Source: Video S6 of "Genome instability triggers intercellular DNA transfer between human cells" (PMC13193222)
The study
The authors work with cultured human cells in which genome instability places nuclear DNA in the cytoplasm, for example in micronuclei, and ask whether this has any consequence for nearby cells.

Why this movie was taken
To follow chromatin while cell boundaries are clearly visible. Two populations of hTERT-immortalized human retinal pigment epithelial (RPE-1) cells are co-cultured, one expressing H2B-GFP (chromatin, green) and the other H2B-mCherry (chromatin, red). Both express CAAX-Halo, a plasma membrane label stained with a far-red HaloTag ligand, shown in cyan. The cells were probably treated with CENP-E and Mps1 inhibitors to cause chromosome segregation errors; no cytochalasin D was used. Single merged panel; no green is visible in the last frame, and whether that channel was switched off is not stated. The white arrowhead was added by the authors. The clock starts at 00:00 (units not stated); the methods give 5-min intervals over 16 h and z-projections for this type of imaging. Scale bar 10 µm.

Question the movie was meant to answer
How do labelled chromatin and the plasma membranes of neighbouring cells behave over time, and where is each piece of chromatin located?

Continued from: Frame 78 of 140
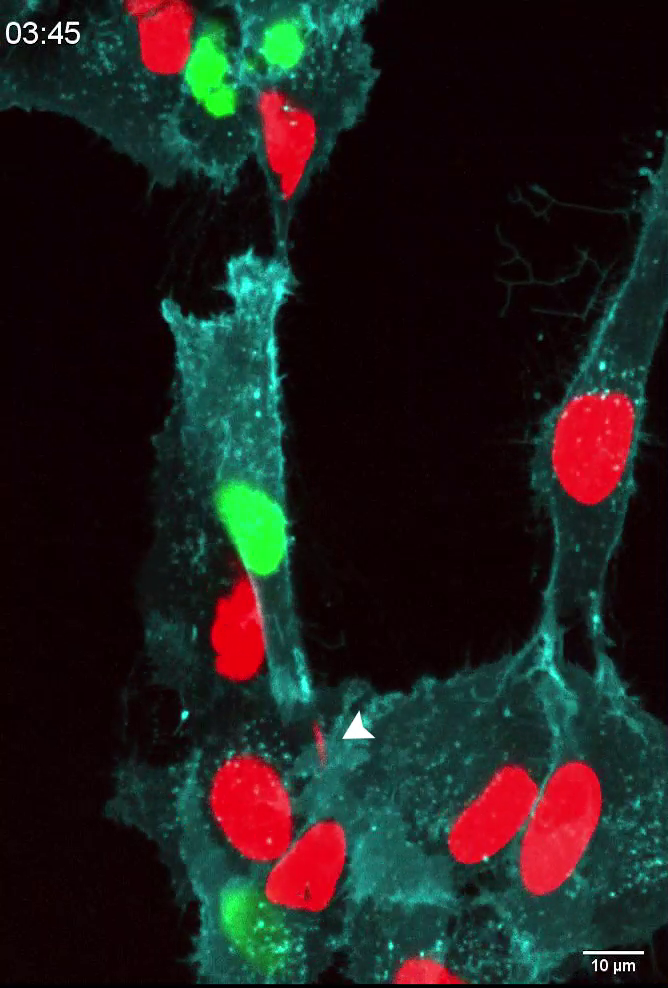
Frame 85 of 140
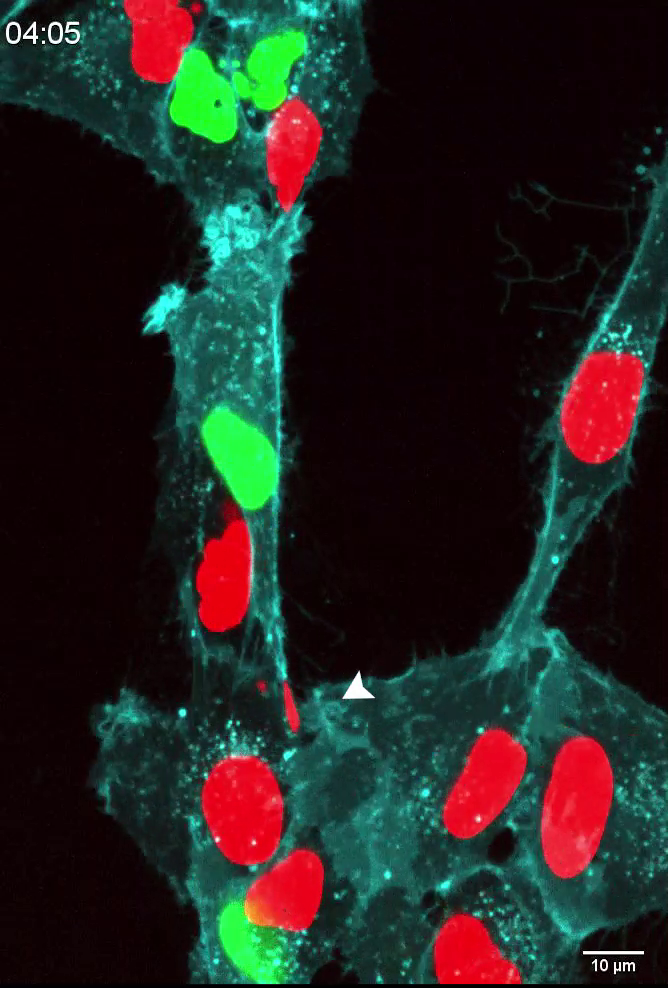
The GFP cell's rear regains contact with the H2B-mCherry rod, and the two now move together. As its nucleus advances about 9 µm, its rear thins, probably under myosin contraction, into a membrane-rich strand whose tip meets the rod by 04:00. The rod shifts about 8 µm toward that cell between 03:50 and 04:05 while the lower daughter's nucleus retreats, so their gap roughly doubles to nearly 20 µm. Either the strand adheres to a daughter process that holds the rod, or the rod is already in or under the GFP cell's tail. Capture is therefore more plausible than before, but I see no enclosing membrane.

The rod faded at 03:50 but is bright and compact by 04:05, when the small speck is also clear nearby. That fits focus drift and argues against lasting H2B loss. The second body is a separate object: it stays on the tip of its own scalloped nucleus, beside the GFP nucleus.

Farther up, the GFP masses swell, one with a nucleolus-like hole and small pieces between them, supporting return to interphase after a faulty division. The migrating GFP cell's ruffling front now reaches that group.

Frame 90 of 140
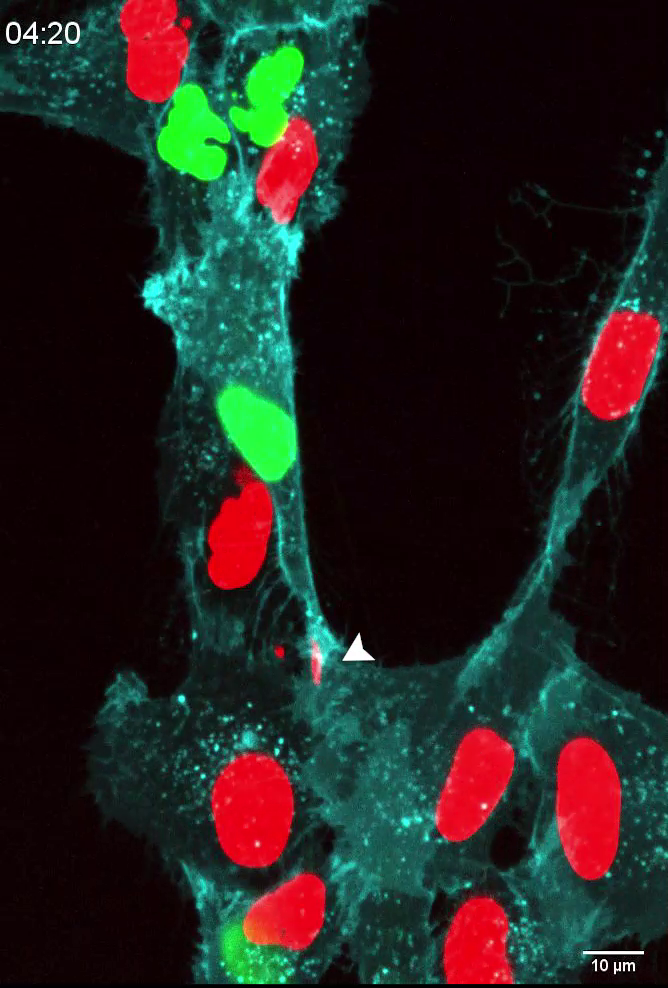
The GFP cell's rear now meets the H2B-mCherry rod more intimately, so capture gains weight but is still not shown. As the GFP nucleus advances about 5 µm, the rod follows by about 8 µm in steady steps. By 04:15 the tail tip has spread into a CAAX-rich patch joined to the neighbouring mCherry cell's lamella, and membrane signal overlies the rod's upper half. The tail could be wrapping the rod, or simply lying over it at a tense adhesion, and I see no closed membrane around it.

The small speck moves the same way by about 6 µm while the smooth mCherry nucleus below it hardly shifts, so that cell is a doubtful host. The scalloped mCherry nucleus, which owns the second body, moves similarly by about 7 µm, so its cell's trailing rear may be dragging or even holding the speck. Rod and speck both fade at 04:10 as nuclei also blur, supporting focus drift over H2B loss.

Farther up, the upper daughter's nucleus turns back from the dividing GFP group toward the migrating GFP cell. A CAAX line separates the two lobed GFP nuclei, supporting completed furrowing.

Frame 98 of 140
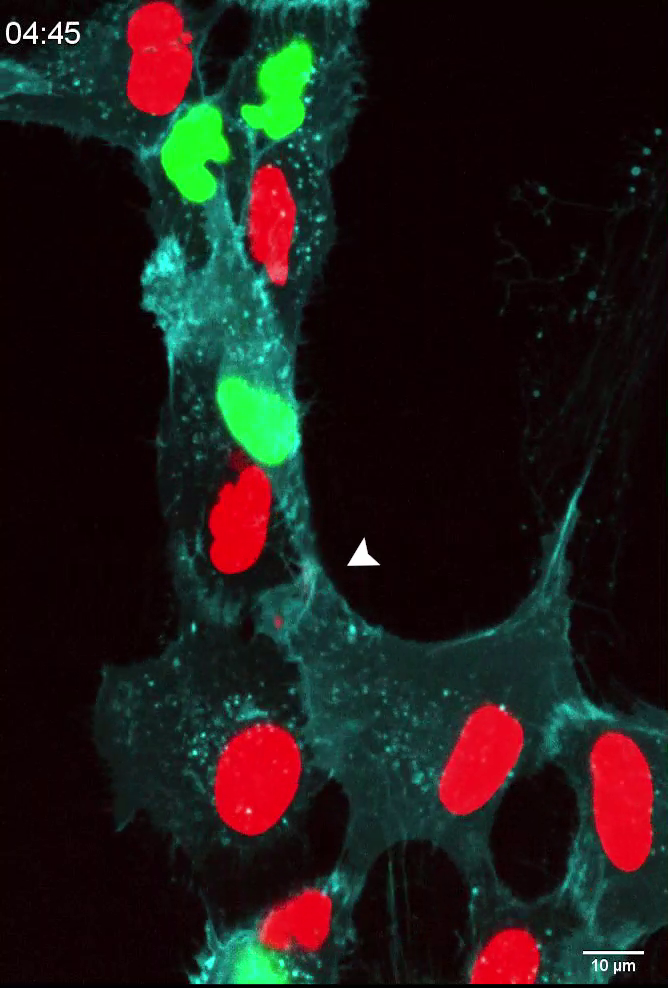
The GFP cell is retracting its rear, and the H2B-mCherry rod travels with the tail tip. The rod moves about 13 µm toward the GFP nucleus by 04:40, while that nucleus advances only 2-3 µm. The tail is therefore shortening, probably through myosin contraction and adhesion release, rather than being towed. This strengthens physical coupling, but the adjoining mCherry lamella stretches up with the tip along a taut, concave edge. The rod could still lie in this lamella, hooked by adhesion, and I see no enclosing membrane.

The rod fades from 04:25 and comes back at 04:40 with well under half its 04:20 signal; at 04:45 a weak rod about 5 µm long remains beneath CAAX-rich membrane. The small speck also dims but recovers fully at 04:40, so shared focus drift does not explain everything; the rod may be lifted in the tail, ruptured or degraded. By 04:45 the speck lies beneath or within a membrane-rich flap of uncertain origin.

Across the gap, an mCherry cell migrates away, drawing its rear into retraction fibres.

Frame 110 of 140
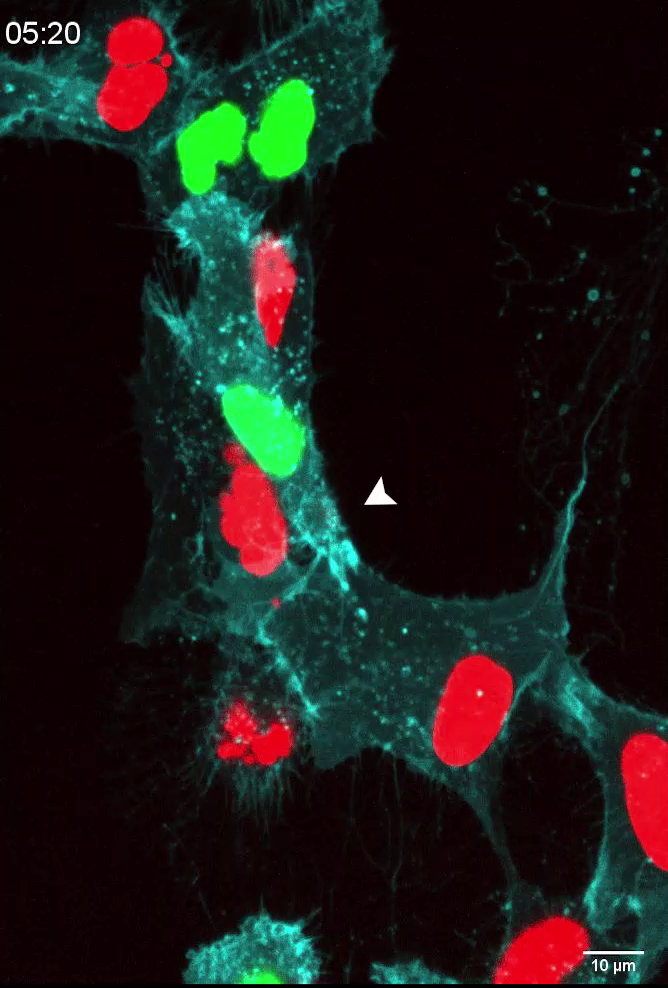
The GFP cell keeps its tail coupled to the H2B-mCherry rod, which stays detectable, so uptake is more plausible yet unproven. Beneath the CAAX-rich membrane of the tail tip, a weak rod about 5 µm long persists from 04:50 to 05:15. The tail stops shortening and widens into a blunt, folded end. By 05:20 the rod is no longer there; a weak, rounder spot of 2-3 µm lies about 8 µm farther up the tail, at a faint rounded CAAX outline. The rod probably moved and compacted, or tipped on end, but this change of shape and place is a weak link in its identity. The outline could be a compartment or just folded membrane. Meanwhile a new ruffling front extends toward the lobed GFP nuclei, and the upper daughter, the sibling of the rod's source cell, moves back toward the GFP nucleus by about 8 µm.

The smooth-nucleus mCherry cell below the speck enters mitosis. It withdraws its lamella from 05:00, leaving retraction fibres, and its nucleus shrinks by 05:10 and becomes separate chromatin clumps by 05:20, fitting prometaphase. The speck stays under other membrane as that cell withdraws, so that cell is probably not its host.

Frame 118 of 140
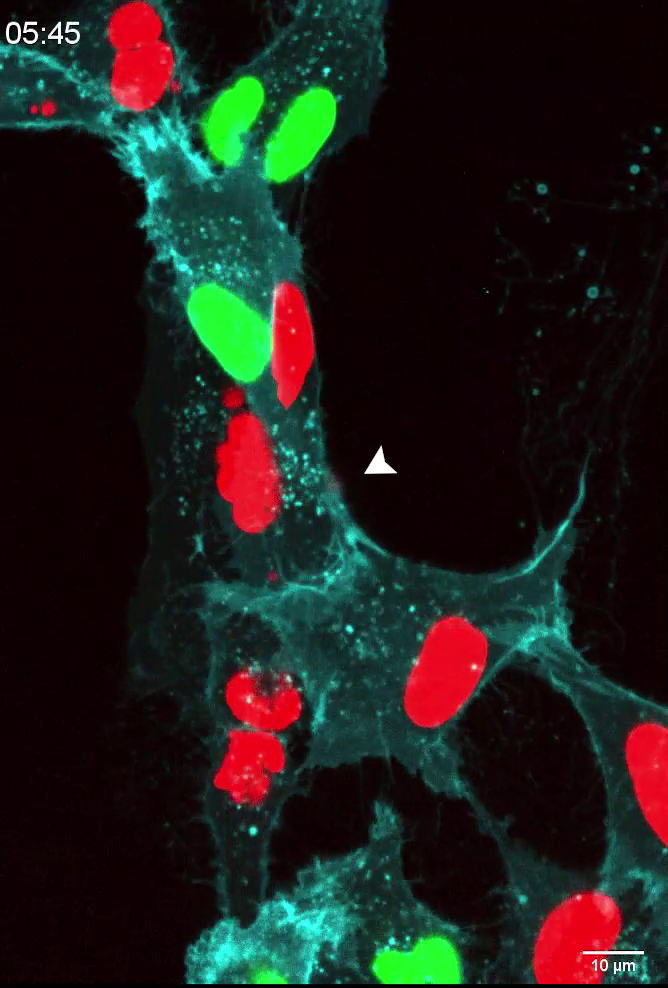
The migrating GFP cell moves its nucleus on, but the arrowed H2B-mCherry spot lags, so the strong coupling seen earlier weakens. The nucleus advances about 17 µm, sliding past the upper daughter's nucleus, which moves about 10 µm the opposite way, while the GFP cell's ruffling front reaches the strand's outer edge. The spot shifts only about 4 µm. After a bright contraction at 05:25, the folded tail spreads into thin fibres, suggesting its tension has relaxed or its adhesions have released. The spot, weak but distinct and 2-3 µm across, persists at the strand's margin; it could lie in the stretched tail or in the upper daughter, which shares the source cell's tag. CAAX puncta, probably endosomes or lysosomes, gather nearby, but I see no compartment enclosing chromatin.

The mitotic mCherry cell enters anaphase by 05:30, only about 10 minutes after prometaphase-like clumping, again fitting Mps1 inhibition. By 05:45 its chromatin has swollen into two lobed, closely apposed nuclei. The speck stays outside this division, while the second body remains on the tip of its scalloped nucleus.

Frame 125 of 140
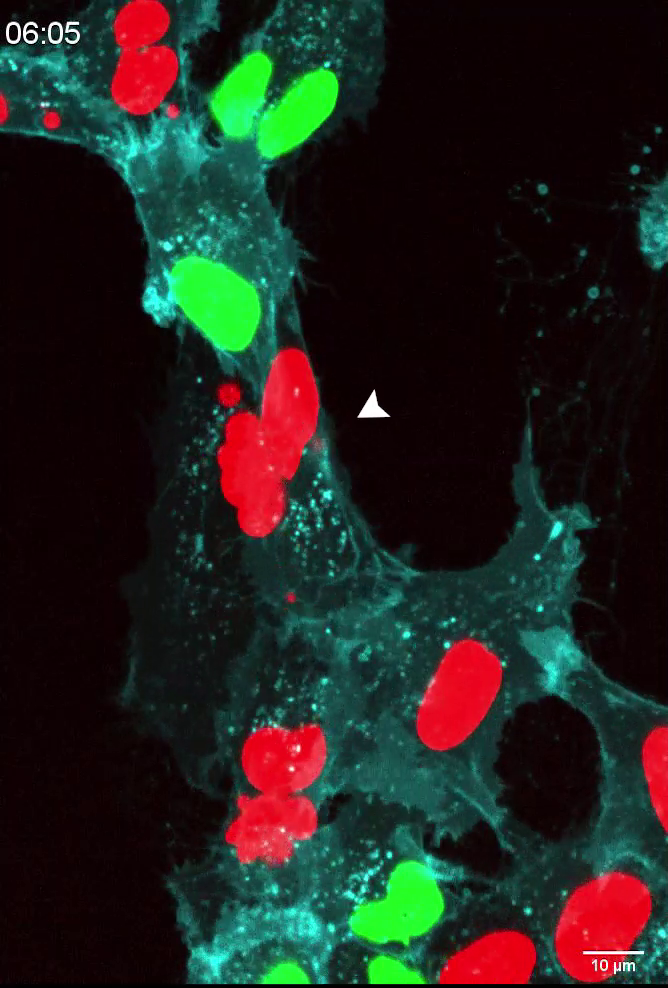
The migrating GFP cell and the arrowed H2B-mCherry spot again move the same way, so their coupling regains weight, though uptake is still not shown. The spot brightens and tightens to about 2 µm at 05:50-05:55, arguing against complete loss, and has shifted roughly 7 µm by 06:05 while the GFP nucleus advances about 5 µm. The upper daughter's nucleus slides about 9 µm the other way, until the spot lies at its edge. This counter-movement fits chromatin in the GFP cell's stretched tail, but the upper daughter carries the same tag and its cytoplasm could also hold it. The CAAX puncta I noted nearby move with the upper daughter's nucleus, so they are probably that cell's endosomes or lysosomes rather than a compartment around the spot.

The recently divided mCherry nuclei fill out but stay lobed and closely apposed, as expected when envelopes reform around scattered chromosomes. Below, a GFP cell advances its lamella and two-lobed nucleus, largely closing the gap and creating another contact between lineages.

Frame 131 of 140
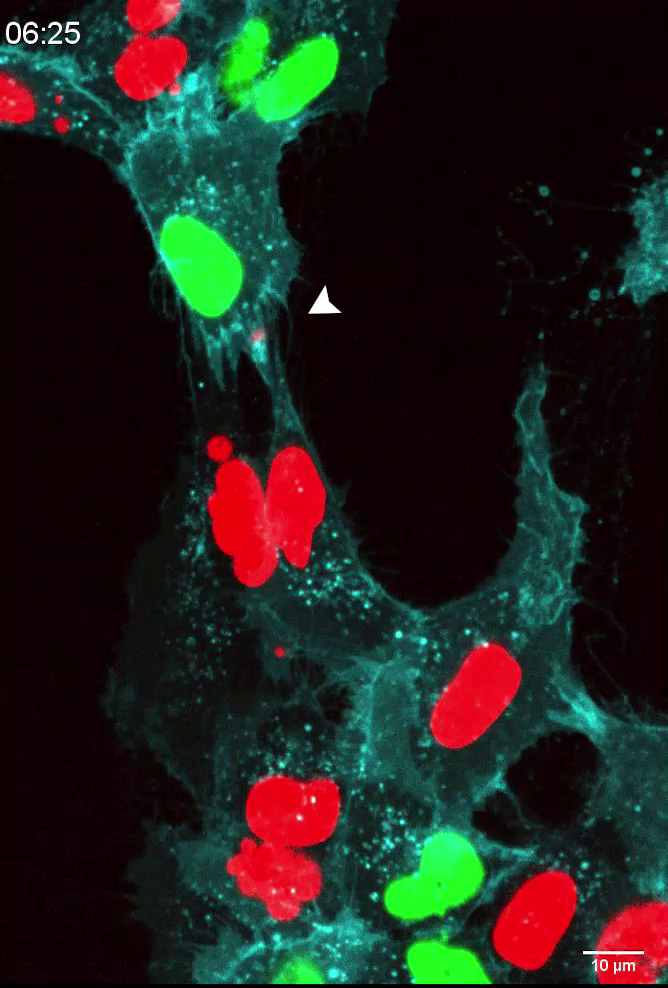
The migrating GFP cell pulls in its rear, and the arrowed H2B-mCherry spot comes with it, the strongest evidence so far for transfer. The spot is lost at 06:10, when the upper daughter's nucleus crosses its expected path, hard to detect at 06:15, faint at 06:20 and clearer at 06:25. By then it lies about 20 µm from its 06:05 position, while the GFP nucleus has advanced only about 7 µm, so tail shortening, probably through myosin contraction, must contribute. The upper daughter's nucleus slides about 17 µm the other way. The scalloped mCherry nucleus beside it retreats too, with its rounder second body still at its tip.

As the cells part, their membranes separate into retraction fibres and thin strands, leaving the spot beside a CAAX-rich patch at the GFP cell's rear. This makes the upper daughter's main cytoplasm an unlikely host. The patch could be folded tail membrane or an uptake compartment, but I see no closed outline. A strand still links the cells, so the chromatin could also be stuck to the GFP cell's surface or sit in the upper daughter's stretched process.

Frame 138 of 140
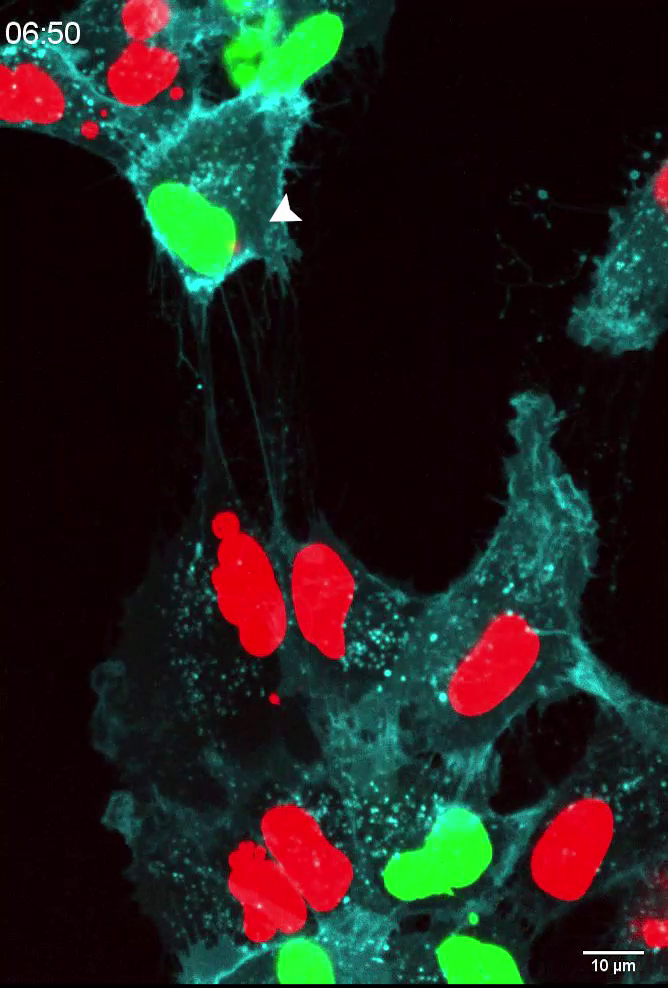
The GFP cell has now carried the arrowed H2B-mCherry spot well inside its own outline, which makes transfer from an mCherry cell the best reading. The spot moves in about 15 µm in 25 minutes against about 6 µm for the GFP nucleus, and by 06:50 it touches that nucleus, a few micrometres inside a bright, contracted CAAX margin. The upper daughter's nucleus retreats about 16 µm the other way, until only thin fibres span a wide gap. A stretched process of that cell is therefore now an unlikely host.

The CAAX-rich patch over the spot until 06:35 no longer stands out around it. It may have been folded tail membrane or an uptake compartment, so whether the chromatin is in a vesicle or free in cytoplasm is unresolved. Projection also cannot exclude chromatin stuck to the cell surface, and two weak links remain to the original body: the rod-to-spot change at 05:20 and the loss from view at 06:10 beside the sibling's nucleus.

The second body stays with its scalloped nucleus and the small speck stays among the mCherry cells, so close contact alone did not move them.

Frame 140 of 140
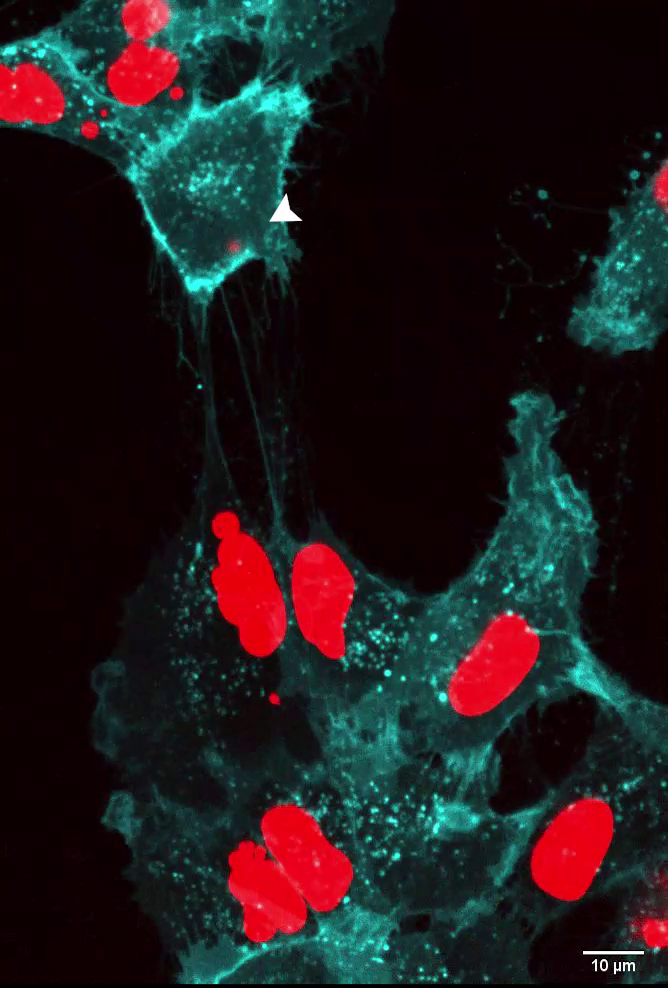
The cells do not change here: every nucleus, membrane and fibre holds its 06:50 position, so the GFP nuclei have not lost their H2B. Their signal is simply not displayed, which exposes chromatin it partly masked.

Without it, the H2B-mCherry trace is a compact, rounded body about 2 µm across, inside the migrating cell's CAAX outline and at the edge of its hidden nucleus. The recipient nucleus shows no detectable mCherry. That argues against fusion with an mCherry cell or wholesale exchange of tagged histone, and supports transfer of a discrete chromatin piece, probably taken up through the contracting tail. The body is much dimmer than the mCherry nuclei and nearby micronuclei, fitting little DNA, partial H2B loss or a different focal depth.

No distinct CAAX ring surrounds it, but a thin or CAAX-poor vesicle could be missed. Free cytoplasmic chromatin, an enclosed fragment and surface attachment therefore remain possible, and the movie ends before showing whether it persists or acts in its new host.

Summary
In these RPE-1 cells, H2B tags reveal chromatin's lineage and CAAX-Halo shows the membranes. An H2B-mCherry cell enters mitosis at about 00:15-00:25 and separates its chromatin by 00:35 without a visible metaphase plate, as expected if Mps1 inhibition bypassed the checkpoint. Its daughters reform irregular nuclei. The lower one keeps a bud near the sibling junction, which becomes a micronucleus-like body by 02:05.

This body first moves with its nucleus, then parts from it after 03:05 and stretches into a rod about 8 µm long by 03:35. It briefly loses the GFP cell's tail at 03:45, then follows that retracting rear from 04:00. Its signal falls to well under half between 04:20 and 04:40, but a weak rod persists under the tail's membrane until 05:15 and a rounder spot from 05:20. The upper daughter, sibling of the source cell, slides past the GFP cell the other way. From 06:15 to 06:50 the spot moves into the GFP cell's outline as the lineages pull apart. That cell's rear shortens more than its nucleus advances, so contraction and adhesion probably help carry the chromatin. Two other visible divisions are also faulty.

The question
The movie answers this largely. Chromatin left out of an mCherry daughter's nucleus stays in that daughter's process at 02:05 (frame 45), regains the GFP cell's rear by 04:00 (frames 83-98), and a spot ends within that cell's outline at 06:50 (frames 131-140). The wide membrane gap makes the upper daughter's process an unlikely host, so intercellular transfer is the best reading.

The body can be followed in nearly every frame. Its identity is weakest at 05:15-05:20, when a rod gives way to a spot 8 µm away (frames 108-110), and at 06:10, when the upper daughter's nucleus crosses its path (frame 126). I never saw an enclosing membrane, and both lineages carry the same CAAX label. The movie therefore does not show the moment of uptake, or whether the fragment is vesicular, free in cytoplasm or on the surface.

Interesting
1. The chromatin elongates where its nucleus and the GFP cell's rear move apart (03:15-04:00), then travels as that rear shortens. A retracting tail might pinch off a neighbour's process, as in trogocytosis. In a similar recording from the same study, an H2B-GFP body on a thin fibre between cells ends up beside an mCherry nucleus. Here a second body stayed on its scalloped mCherry nucleus although the GFP nucleus pressed beside it, and a small third speck stayed among the mCherry cells, so contact alone seems insufficient. Coupling is fairly certain, the mechanism speculative. Test: differently coloured membranes, volumetric imaging, and acute myosin or dynamin inhibition.

2. The spot carries no more than about half of the original body's signal. Most of the drop comes in one step at 04:20-04:40, while the rod is at the tail tip, with fluctuation afterwards. Envelope rupture, H2B loss, DNA degradation or leaving part behind could explain this, but so could focus; confidence is low. Test: z-stacks with a DNA dye, an envelope-integrity reporter and cGAS, followed by DNA FISH.

3. Round, ring-like CAAX vesicles appear on fibres as the mCherry cell across the gap migrates off (from about 03:50) and enlarge by 05:20 (frame 110), where frame 1 shows only bare branches. Migrasomes grow at the tips and intersections of retraction fibres (PMC5674152) and are reported in RPE cells (PMC11352285). These vesicles carry no detectable chromatin, suggesting a separate route for membrane release. Confidence is moderate. Test: TSPAN4 labelling and electron microscopy.

